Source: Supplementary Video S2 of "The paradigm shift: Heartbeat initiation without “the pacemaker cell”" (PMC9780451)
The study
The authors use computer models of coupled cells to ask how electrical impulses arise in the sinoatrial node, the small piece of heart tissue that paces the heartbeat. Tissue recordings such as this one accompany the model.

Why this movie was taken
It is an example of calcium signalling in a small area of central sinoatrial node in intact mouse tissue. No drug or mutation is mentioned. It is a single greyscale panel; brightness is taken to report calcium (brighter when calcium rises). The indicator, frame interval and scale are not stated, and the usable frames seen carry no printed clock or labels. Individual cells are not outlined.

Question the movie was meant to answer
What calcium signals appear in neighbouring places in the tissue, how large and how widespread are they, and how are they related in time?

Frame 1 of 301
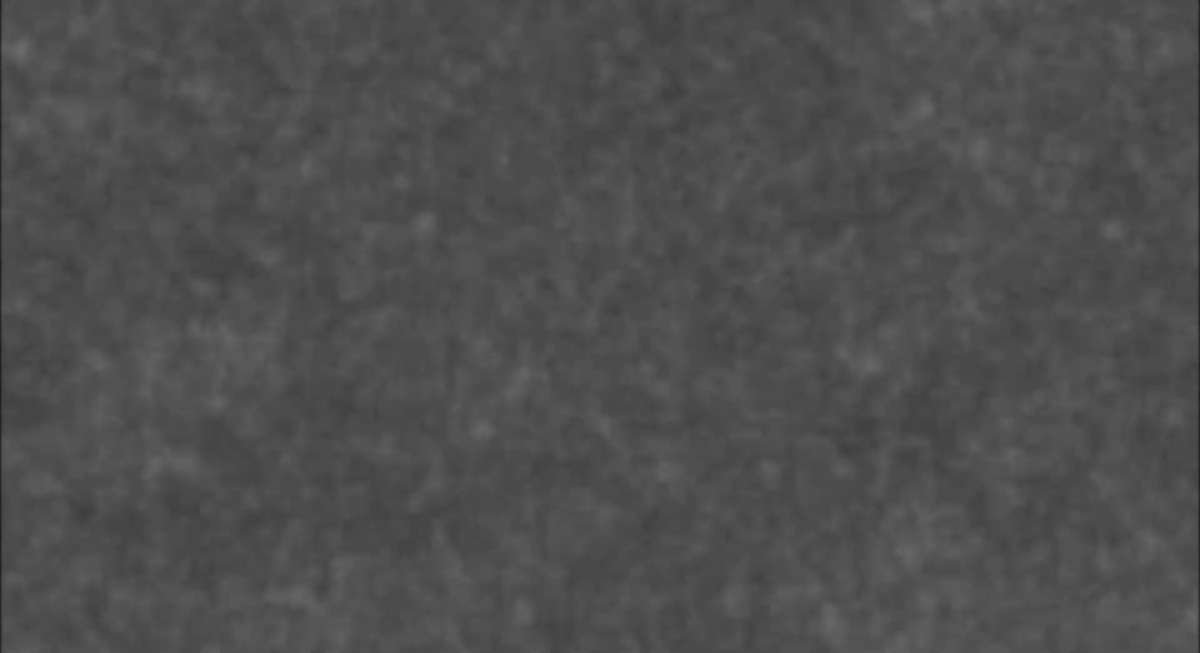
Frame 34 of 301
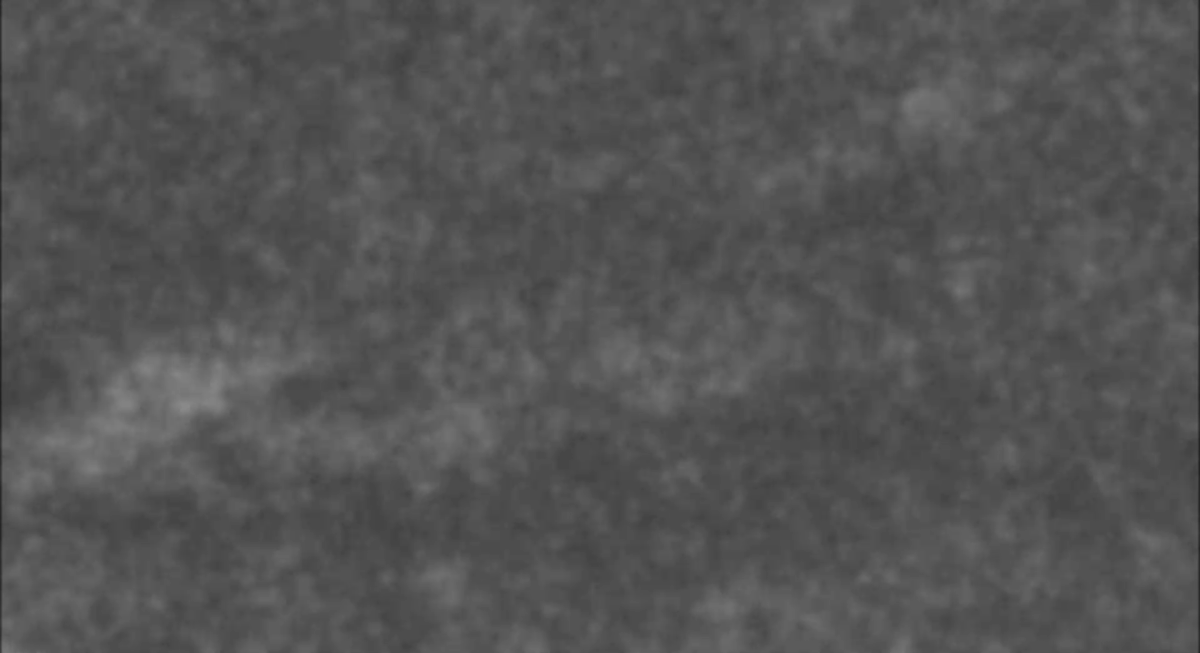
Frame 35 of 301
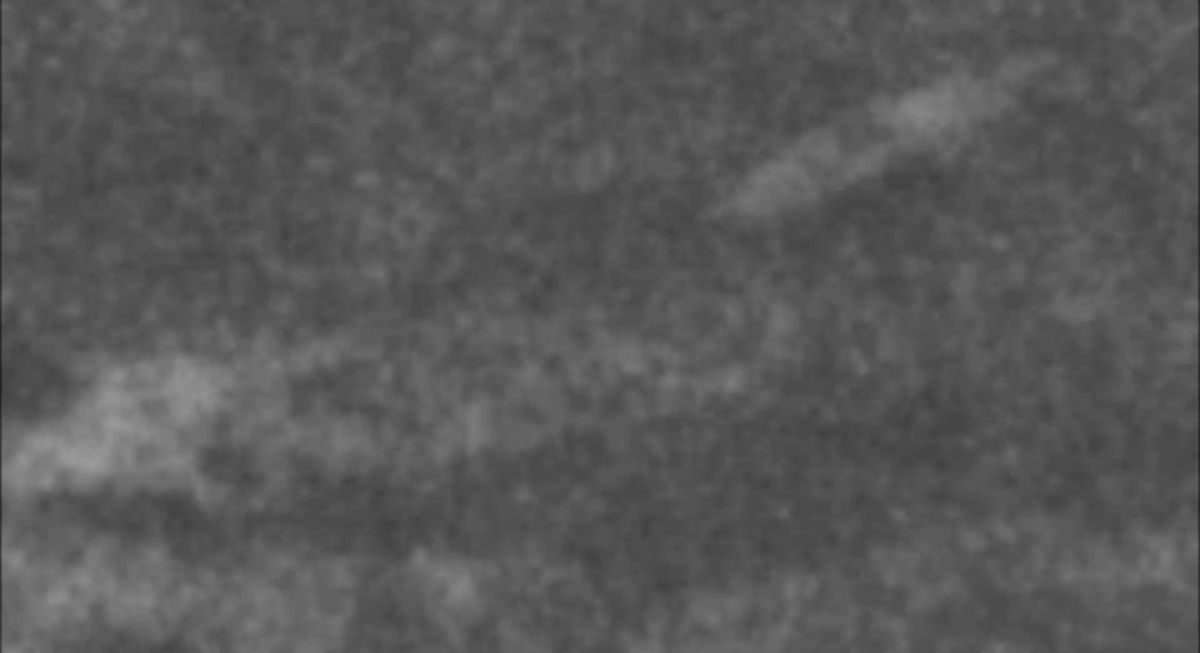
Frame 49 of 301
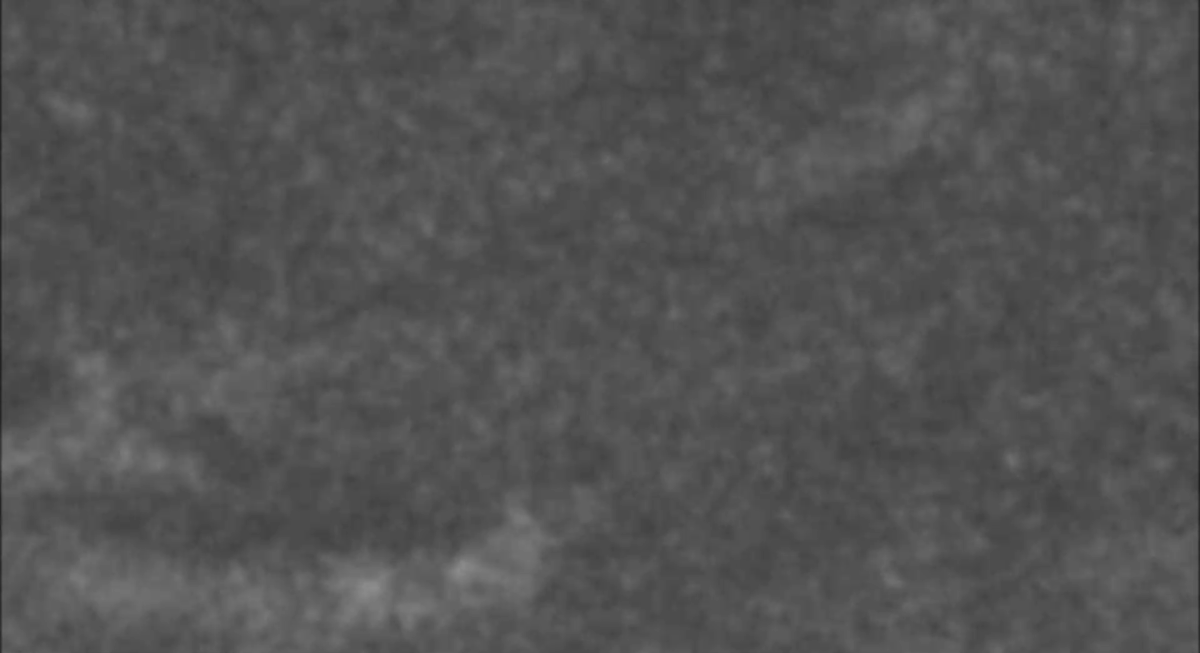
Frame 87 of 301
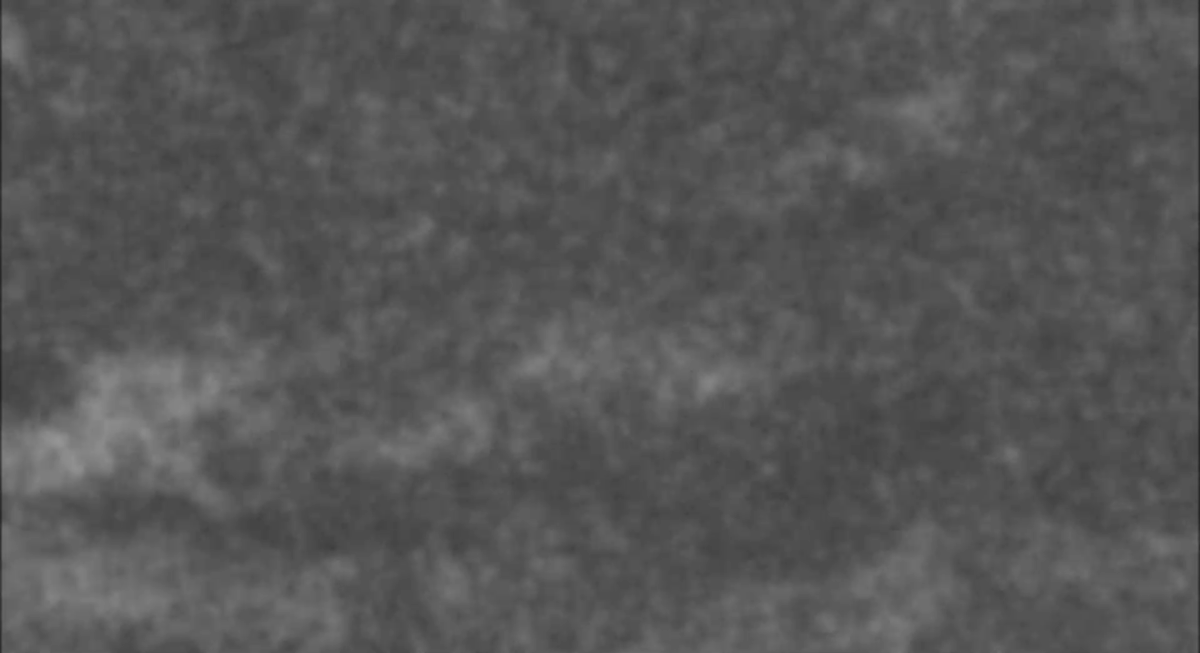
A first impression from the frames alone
Beat timing stays steady while the amount and place of early release change. Seen in frames: the spindle fires near frames 34, 87, 144, 200 and 255 (intervals 53, 57, 56, 55), although the left region releases early and strongly before round 3 and barely at all before round 5. The round with the strong left release ended the longest interval, so more visible local release did not bring the beat forward. Inference: the rhythm may be set by the averaged network, by membrane channels or by a site outside the field, with these foci reporting or only modestly assisting it.

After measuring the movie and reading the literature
Heartbeats keep time while one early focus varies
In one small patch of mouse pacemaker tissue, five beats come at almost even intervals although one spot's early calcium release ranges from very strong to absent, but a second spot releases early before all five beats, and four intervals are too few to say whether early release sets the timing.

The cause of the steady rhythm cannot be tested in this movie: it holds four complete intervals, no voltage, no drug, and no view outside the field. What can be checked is the observation, and it stands. The spindle cell fires at intervals of 52.9, 57.0, 55.8 and 55.2 frames, and the whole field agrees. Over the same five beats, early release in the left region is 2.1, 5.4, 20.9, 7.6 and -0.8 grey levels: dominant before beat 3, which ends the longest interval, and undetected before beat 5. Drift is zero, nothing saturates, and repeated frames come only after the fifth beat.

Early release is not variable everywhere, however. A mid-field region rises before five of five beats with little change in size (CV 0.18) and at a latency varying by 2%. That is near to the 'consistently earlier focus' the first reader named as counting against the idea. Its latency rises with cycle length at three of five thresholds (r 0.91-0.99; only one with p < 0.05) but not convincingly at the two lowest (r 0.22 and 0.56), and the two measures share a reference time.

The first reader's inference is therefore undecided. Left release size against cycle length gives p = 0.375, an absence of evidence. A longer pause also allows more release. With a fixed delay after the previous beat, four of five measures point towards more release with a shorter cycle, none significantly.

The likeliest account is ordinary: noisy single sites under a steadier combined drive. The field-wide early rise varies less than a typical patch (CV 0.18 against 0.61), but patches do not cancel one another. In four of five early-releasing regions, more early release goes with a smaller following transient (r -0.92 to -0.996); bottom-right fails, lower-left shows a similar value without clear early release, and undisclosed temporal filtering is not fully excluded. Store depletion or refractoriness would explain it, but that is inferred.

Video1 repeats the broad contrast only: 14 intervals varying by 0.9% and uneven local amplitudes.

The source paper says local releases precede neighbours' transients and may summate. Its two figures are models and its supplement shows ion currents. The detailed analysis of this video, in Bychkov 2020 Figure 6, could not be opened. Release timing predicting cycle length is known in single cells, and variable local signals beneath a fairly regular impulse in tissue. This is a small new case of a known kind, from one field.

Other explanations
(a) Early-release timing helps set the beat. For: the mid region precedes 5 of 5 beats and its latency rises with cycle length at 3 of 5 thresholds; in single cells mean release timing predicts cycle length. Against: 2 of 5 thresholds give r 0.22 and 0.56, only 1 reaches p < 0.05, and latency and cycle length share the previous beat time. About 40%, compatible with the main explanation. 
(b) The beat is imposed from outside the field. For: regional activation spans only about 2 frames; left release size does not track interval. In beat 2, which ends the shortest interval, left, lower-left and right tissue fire about 0.3-0.8 frames earlier relative to the spindle at the same threshold, near the timing limit. Against: nothing outside was imaged. About 40%, compatible. 
(c) Membrane channels alone: no voltage or blocker; cannot be judged. 
(d) Motion, focus or display artefact for the timing and release: zero measured drift, no saturation, release far above noise and following cell shapes; under 3%. For the trade-off only, temporal filtering of the movie before publication is not excluded: post-beat baseline falls with early release in left (r = -0.80) and lower-mid (-0.96), but by about 1 grey level against transient drops of 7-26, and not in mid or bottom-left (+0.17, +0.21). About 10%.

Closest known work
PMC3695077 (opened), the nearest: 9 single rabbit pacemaker cells. Same: individual releases vary beat to beat in a beating cell. Differs: mean timing of all releases predicts cycle length (p < 0.001); here tissue, 4 cycles, size of one site. 
PMC10150214 (opened), nearest in tissue: review of intact mouse node. Same: releases vary in phase, frequency and amplitude among cells under a fairly regular impulse; some clusters' releases precede neighbours' transients, others show no discernible relation; store load is said to carry memory between cycles. Differs: no test of release size against interval or next transient in the passages read. 
PMC13174630 (passages opened): noise aids firing; same theme, different test. 
PMC9091312 (passages opened): model in which heterogeneity gives robust firing. 
PMC9665107, Bychkov 2020 (could not be opened): source recording and its analysis. 
Tagirova 2025 preprint: seen only as a reference; not found by search. 
Left as new: only the beat-by-beat numbers for one field, including the early-release against transient trade-off, and these may be in Bychkov 2020 Figure 6.

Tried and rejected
Duplicate, drift and saturation artefacts: rejected for the beats used. 
Patch-by-patch compensation as the cause of steadiness: came out against, variance ratio 8.7. 
Constant pre-beat calcium threshold: pre-upstroke level 2.1, 2.05, 2.43, 2.44, 1.81, not constant enough to claim. 
Release at fixed delay after the previous beat (30-48 frames), removing the duration confound: left +0.57, field -0.57, mid -0.62, lower-mid -0.85, bottom-right -0.75; all p > 0.16. Four of these five point towards more release with a shorter cycle, against the first reader, but none is significant. 
Release size v the next cycle: left 0.40, field -0.07. 
Trade-off: bottom-right fails, lower-left shows it without clear early release, and the field-wide sum does not reach significance (r = -0.75, p = 0.16); lower-mid release falls and transient rises steadily from beat 1 to 5, so a slow trend could explain that region. 
Video1 pre-beat patches v cycle length: |r| 0.13-0.48, mostly bright muscle-like tissue at the bottom edge; uninformative. 
Earliest-site ranking: the search window starts 24 frames before the beat, so the first site is censored; not used.

